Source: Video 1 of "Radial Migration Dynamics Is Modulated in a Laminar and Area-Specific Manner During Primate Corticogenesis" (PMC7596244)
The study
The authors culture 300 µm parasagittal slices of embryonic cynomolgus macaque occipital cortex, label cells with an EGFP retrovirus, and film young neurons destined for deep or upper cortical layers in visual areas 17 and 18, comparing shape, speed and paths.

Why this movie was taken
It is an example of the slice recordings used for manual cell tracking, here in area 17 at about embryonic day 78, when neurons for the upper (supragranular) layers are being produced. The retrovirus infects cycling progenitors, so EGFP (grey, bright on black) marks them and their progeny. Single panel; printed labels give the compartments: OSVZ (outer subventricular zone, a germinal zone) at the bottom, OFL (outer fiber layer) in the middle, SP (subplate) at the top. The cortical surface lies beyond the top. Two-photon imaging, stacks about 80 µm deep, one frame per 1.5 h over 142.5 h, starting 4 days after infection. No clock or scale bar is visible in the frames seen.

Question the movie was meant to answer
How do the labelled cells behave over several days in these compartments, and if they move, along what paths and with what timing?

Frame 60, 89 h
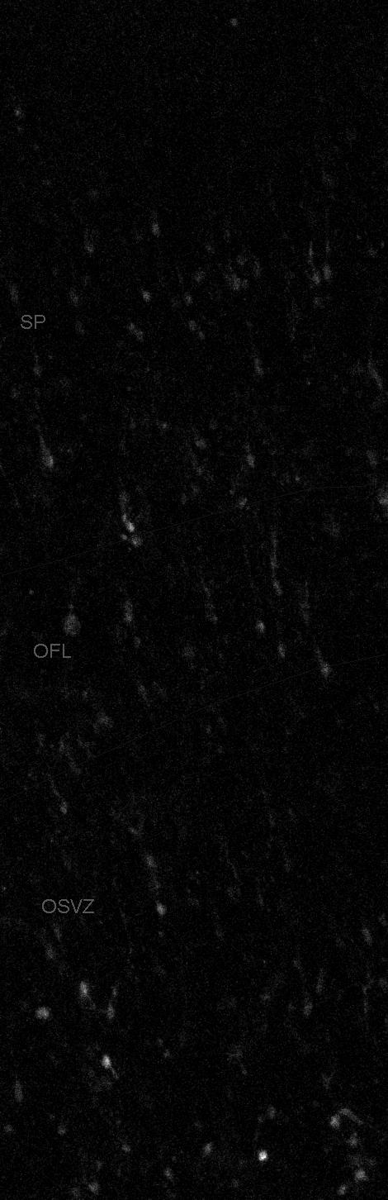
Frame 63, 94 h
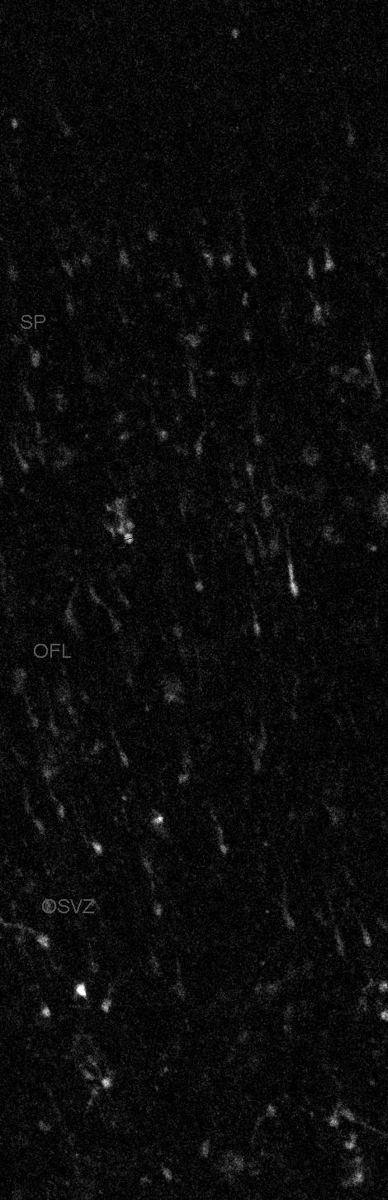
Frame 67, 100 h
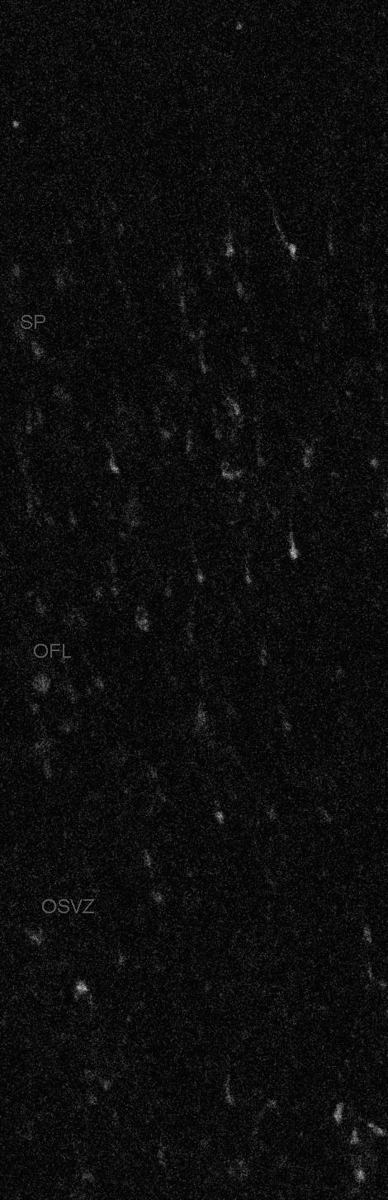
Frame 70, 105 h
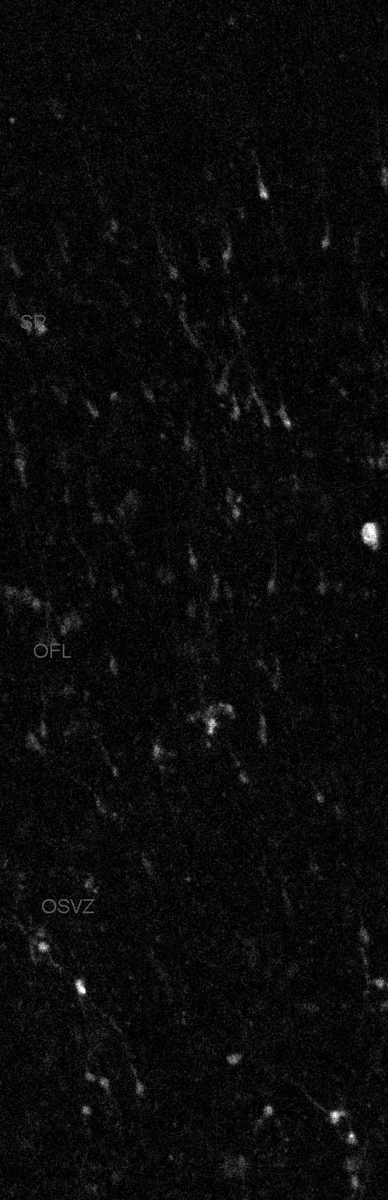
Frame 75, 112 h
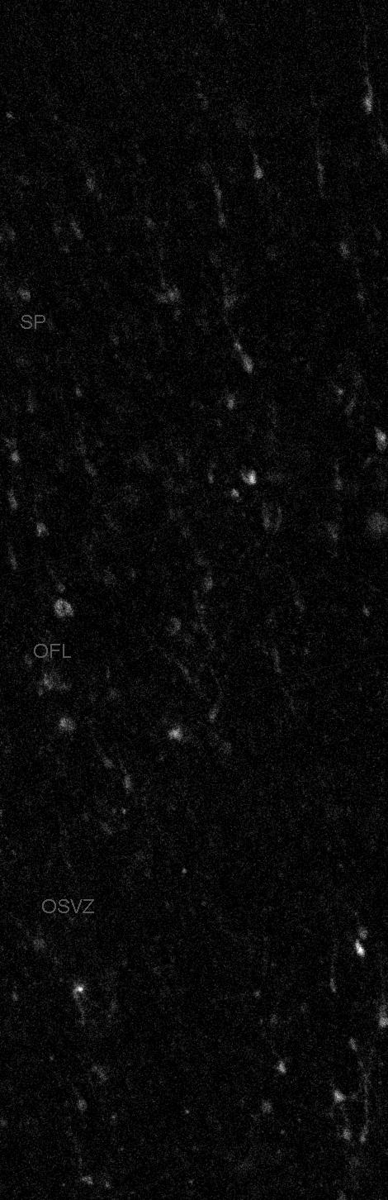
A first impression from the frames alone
The two long-term OSVZ residents are probably sisters: the upper one climbs the parent's basal fibre to its kink, parks there and stays linked to the lower one. Seen: the soma is single at 77 h, elongated at 80 h and two bodies at 85 h. The upper body moves along the parent's surfaceward process. At 94-109 h a bright soma lies about where the parent's fibre was kinked at 71-77 h, and a thin fibre runs from it to the cell in the parent's place (clear at 97, 102 and 109 h). Two somata occupy these same places at 118-142 h. Known: basal radial glia often divide along the radial axis, and the upper daughter usually keeps the basal process. Inference: the upper daughter did not leave as a neuron. It moved slowly up the fibre over several hours after division, then settled as a second resident beside its sister for about two days. The notes treat the late pair as unrelated residents and describe their connection as overlap or possible contact. If they are sisters, this is a symmetric-fate division with displacement along an inherited fibre, unlike the rapid jump before division known for these cells.

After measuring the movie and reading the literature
Likely sister cell climbs parent's fibre, then stays
In one pair of cells in a slice of embryonic monkey cortex, a presumed stem cell seems to divide and one daughter creeps for about 13 hours up the fibre its parent had sent towards the brain surface, then stays there for about a day or more near its sister; what kind of cell it became was not tested.

What could not be tested comes first. The fate of the two cells, their depth and the moment of cell division are not visible in this projected, 1.5-hourly movie, and everything below concerns one pair in one slice.

Neurons for the upper layers of primate cortex come largely from basal radial glia, stem-like cells that send a long fibre towards the brain surface. One such presumed cell sits in the outer germinal zone for more than three days, a single soma with a kinked fibre. Are two bright residents seen later its daughters?

The first half of that story is well supported. The soma elongates at 78-79.5 h and is two touching bodies at 81 h. Signal along the fibre, scaled to the field, did not step up when the second body appeared, as expected for a split and not for a labelled passer-by, though saturation and later changes make this a weak test. The upper body then moves along the fibre as one unbroken trace, its separation growing from 13 to about 63 px in 12 h. The images darken to 91.5 h, but both bodies fade and recover together at a steady ratio. From 93 to 114 h the upper body lies at the old kink.

A strand leaves the lower body towards it. On averaged frames its weakest point beats about 98% of random paths, but in single frames the same test passes in only 4 of 13 early and 10 of 16 later frames, and it does not single out the upper soma as the end point. A physical link is therefore likely, not shown.

The second half is weaker. At 114-117 h the upper body shifts about 13 px beyond drift, its relative brightness rises, it looks like a migrating neuron without a link for three frames, and a faint neighbour appears. A body then settles at the kink to the end. Whether it is the same cell is about even.

That both cells stayed progenitors is untested. In human tissue, inheriting the fibre does not predict fate, and a stalled neuron or intermediate progenitor would look alike here.

In the text I read, Figures 1-3 and the supplement, the source paper tracks migrating neurons and does not report this pair. Radial divisions in which the upper cell keeps the fibre, and symmetric amplifying divisions, are known. The known jump is rapid and precedes division. The slow movement afterwards is what is left, with no clear repeat in Video 2 and Betizeau 2013 unread.

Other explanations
1) A labelled neuron reaches the resident and climbs past it. For: migrating cells follow such fibres. Against: no body seen approaching in frames 50-54, no step up in signal, and the body then stays. About 0.15. 
2) The upper soma was replaced at 114-117 h. For: a near-dark frame (78), a 13 px shift after drift, changed brightness ratio, neuron-like shape without a link in frames 79-81, and a faint neighbour that could be the original cell. Against: a body settles at the kink with a strand towards the lower soma from frame 83. About 0.4. 
3) The upper soma was replaced at 91.5-93 h. For: the upper soma is near the noise at 91.5 h. Against: ratio 0.57 then 0.49 and continuous position. About 0.1. 
4) The upper daughter is a paused neuron or intermediate progenitor. For: neurons pause in this tissue, and process inheritance does not predict fate in human bRGs (PMC11098750). Against: it stays about 20 h at least, against a 9 h pause in the source example. About 0.5, compatible with the sister reading. 
5) The link is an overlap of processes at different depths. Cannot be excluded from the projection. About 0.35. 
The rivals are not exclusive and do not sum to one.

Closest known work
Nearest opened: PMC11098750 (passages), live/fixed imaging of human bRG divisions. Same: symmetric amplifying divisions are abundant; one daughter inherits the process; a SOX2+ daughter without it can regrow one. Differs: human tissue and organoids, fate stained about 30 h after division; no slow climb after division in the passages read. 
PMC6710321 (review, passages): in most bRG divisions the upper cell keeps the basal process; macaque bRGs divide repeatedly, symmetrically or not, and show varicosities (citing Betizeau 2013); translocation is just before cytokinesis. 
PMC7467727 (passages): defines mitotic somal translocation as at least 20 um/h; also measures oRG migration before division. 
PMC5290330 (passages): radial glia keep the basal fibre through mitosis, in ventricular cells. 
Not opened: Betizeau et al. 2013 (Neuron), same group and species, not returned by searches; likeliest to describe this already. 
What is left as possibly new: only the slow movement after division and the stop at a kink, in one pair.

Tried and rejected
Automatic tracking of ordinary migrants as a speed reference: median 0.15 px/h, plainly failing on visible migrants, so not used. Mean intensity of the link: not selective. Weakest point of the link on averages: above most random paths but not specific to the upper soma. An apparent earlier split of the parent at 66-69 h (frames 45-47): a diffuse body crosses the fibre and moves off left, and soma and fibre are unchanged at frame 48. Field drift: far smaller than the climb, about half of the frame 77-79 jump. Conversion to micrometres: no scale in the movie, so speed stays in px/h and its comparison with 20 um/h is qualitative.

